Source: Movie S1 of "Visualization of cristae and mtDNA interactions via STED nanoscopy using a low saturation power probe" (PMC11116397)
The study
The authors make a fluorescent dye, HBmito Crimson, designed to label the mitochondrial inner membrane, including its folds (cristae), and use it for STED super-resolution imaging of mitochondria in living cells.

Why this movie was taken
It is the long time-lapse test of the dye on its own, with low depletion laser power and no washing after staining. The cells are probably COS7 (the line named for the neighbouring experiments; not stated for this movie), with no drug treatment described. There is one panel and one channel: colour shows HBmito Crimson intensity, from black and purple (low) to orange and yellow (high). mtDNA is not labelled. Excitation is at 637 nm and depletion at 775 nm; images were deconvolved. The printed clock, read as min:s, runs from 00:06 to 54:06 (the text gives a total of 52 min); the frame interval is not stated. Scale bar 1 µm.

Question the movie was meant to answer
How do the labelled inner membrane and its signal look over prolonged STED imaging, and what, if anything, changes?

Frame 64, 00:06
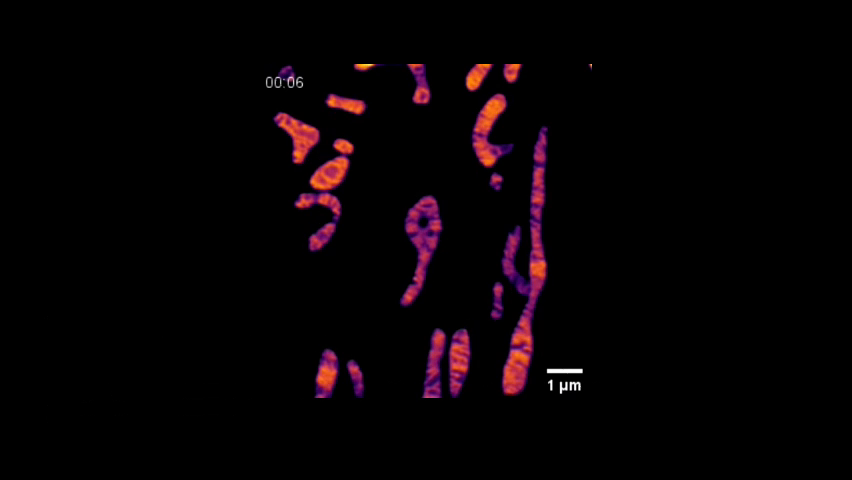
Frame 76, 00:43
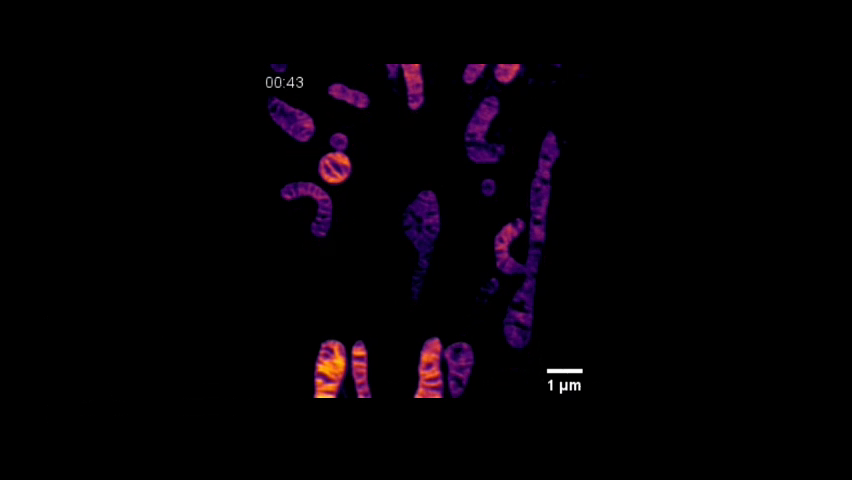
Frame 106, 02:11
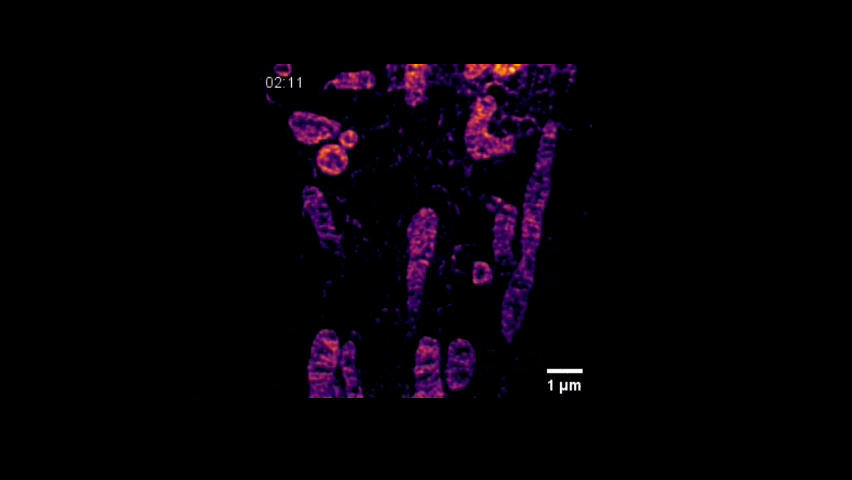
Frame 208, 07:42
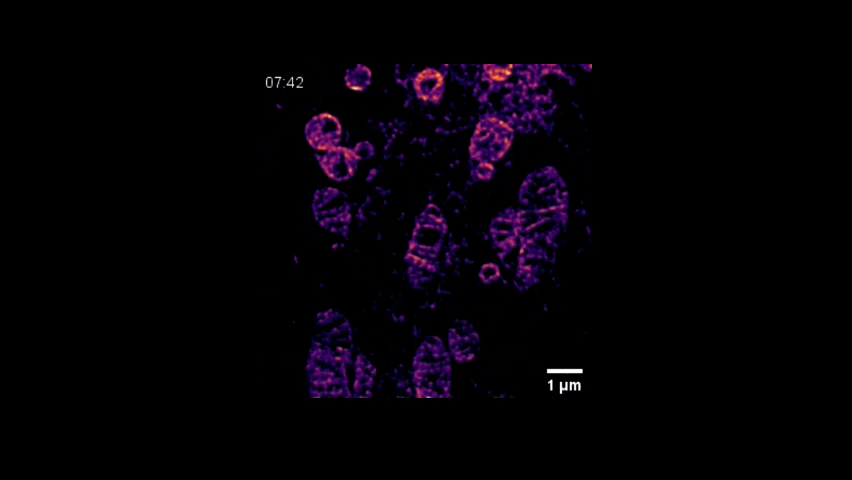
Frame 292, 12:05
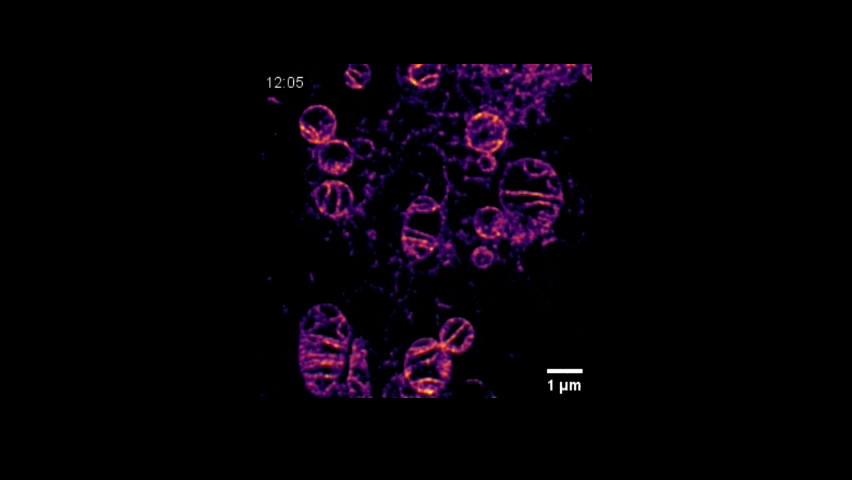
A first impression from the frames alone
Dye retention in the first minute may predict how late a mitochondrion swells or empties. Frames: at 00:43 the tadpole and long tubule are already dim, and both are clearly swollen or gapped by about 07:42. The bright lower-left rod and the narrow rod beside it round up only around 22 and 27 min. In the adjacent lower pair, the rod that dims first becomes the near-empty sphere by about 17:00, while its brighter neighbour keeps internal membrane longer. The initially bright disc is a counterexample, since it empties by about 12 min. Inference: early dye loss and late osmotic failure could share a cause, such as a per-organelle damage threshold. Position is a serious confounder, because late swellers lie at the field edge.

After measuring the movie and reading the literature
Early mitochondrial dimming does not clearly predict later swelling
In one 54-minute super-resolution film, neighbouring mitochondria lost their dye one after another within about 90 seconds, but among 13 followed, how early each dimmed did not reliably predict when it swelled, and the three that dimmed last were all cut by the lower edge of the picture.

The proposed prediction fails its main test: across thirteen mitochondria in one field, the share of dye kept at 43 s did not significantly track when each rounded up (rho 0.29, p 0.33). Among the nine not cut by the picture border, only 12 of 35 pairs fall in the proposed order. No other movie can test it: three start too late and one stops too early.

What is real is the stagger. The film opens on slender rods packed with inner membrane. By 43 s eleven of fourteen have dimmed, the tadpole to 28% of its earlier displayed signal, while three rods at the lower border have not. Two adjacent rods that began alike differ nearly threefold at about 50 s. By about 97 s the late three have fallen as well. The contrast is exaggerated, because frames appear to be scaled individually. Release of a charged dye as each mitochondrion depolarises is plausible but untested; nothing here reports potential.

The three late dimmers share the lower border. Border-cut mitochondria retained more dye than whole ones (p 0.004, four against ten), as expected if part of each lay outside the scanned light. Once cut status or height is allowed for, retention tells nothing about rounding (-0.11 and -0.04). The population creeps upward, and four of four bottom-cut mitochondria were scored round only after clearing the border.

Several results weaken this edge account. Scoring is partly circular, since a cut organelle cannot look round. Cut and whole mitochondria do not differ significantly in rounding time (p 0.12), and height matters even given cut status (0.73, p 0.005). The top-cut rod kept less dye than the whole arc. Allowing for length alone, the first reader's link nearly reaches significance (0.55, p 0.052). I therefore hold the edge account at only about 55%.

One unplanned pattern was stronger than the proposed one: mitochondria brighter at the start rounded earlier (-0.61, p 0.03; whole ones -0.74, p 0.026). Among about thirty uncorrected comparisons it is a hint that dye load sets the damage, no more. Length also tracked rounding in the nine whole mitochondria (0.73, p 0.026), not in all thirteen.

The paper uses the film to show photostability; its figure shows the later spheres but skips the first minutes. Light-driven loss of another cationic dye, with permanent pore opening tied to swelling, is described in PMC4244163. Rounding was read by eye, unblinded, in one field.

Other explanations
(a) Shared per-organelle damage threshold, as proposed (about 12%). For: D/C order; A and B last in both; rho 0.55, p 0.052 given length. Against: 0.29, p 0.33 unadjusted; 12 of 35 concordant pairs among whole mitochondria; disc, tadpole and arc break the rule. (b) Initial dye load sets damage (about 20%). For: mitochondria brighter at the start rounded earlier, rho -0.61, p 0.03, n=13; -0.74, p 0.026, n=9 whole; still -0.57, p 0.042 given y and length. Against: unplanned, one of about 30 comparisons, uncorrected, mean brightness also reflects focus and shape. (c) Length: 0.73, p 0.026 in the 9 whole; 0.16, p 0.60 in all 13, where cut rods have truncated lengths. (d) Simple bleaching or focus drift (about 8%): against, adjacent rods diverge and dim ones keep resolved cristae. (e) Frame-by-frame scaling changes the size of dimming and mimics recovery, but not within-frame order. Causes (a)-(c) may combine.

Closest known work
Nearest opened: PMC4244163 (passages): illumination of TMRM opens the permeability pore, depolarises mitochondria and releases the cationic dye; permanent high-conductance opening gives swelling. Same: proposed light-driven dye loss. Differs: mostly reversible, other dye and cell, no test of dimming order against swelling. PMC9146742 (passages): stochastic model of photon-stress pore opening, transient to permanent; no swelling prediction. PMC13335114 (passages): photo-oxidative swelling in super-resolution imaging, both cristae-rich and cristae-poor mitochondria. PMC11853634 (passages): phototoxic shape change depending on dye and exposure. PMC11385563 (passages): commentary on the source; nothing on this found. Not opened, abstract or opening only: PMC9907107, PMC8161535, PMC10643176. Left as new: only an uncorrected, one-cell hint that initial brightness, rather than early loss, goes with earlier rounding.

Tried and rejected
Absolute intensity curves: frame maxima are pinned. Tracking masks after about frame 100: labels merge. Automated aspect ratio in crowded rings: leaks, unreliable by frame 387, so rounding was read by eye. S4 as a replicate: too short, rounding not scored. Grey levels are approximate: colour residual against inferno 17.6 median, 61 at the 95th percentile. Earlier wording that nearly called the edge effect established was withdrawn after a check. A literature search for dye load versus swelling order gave no match.

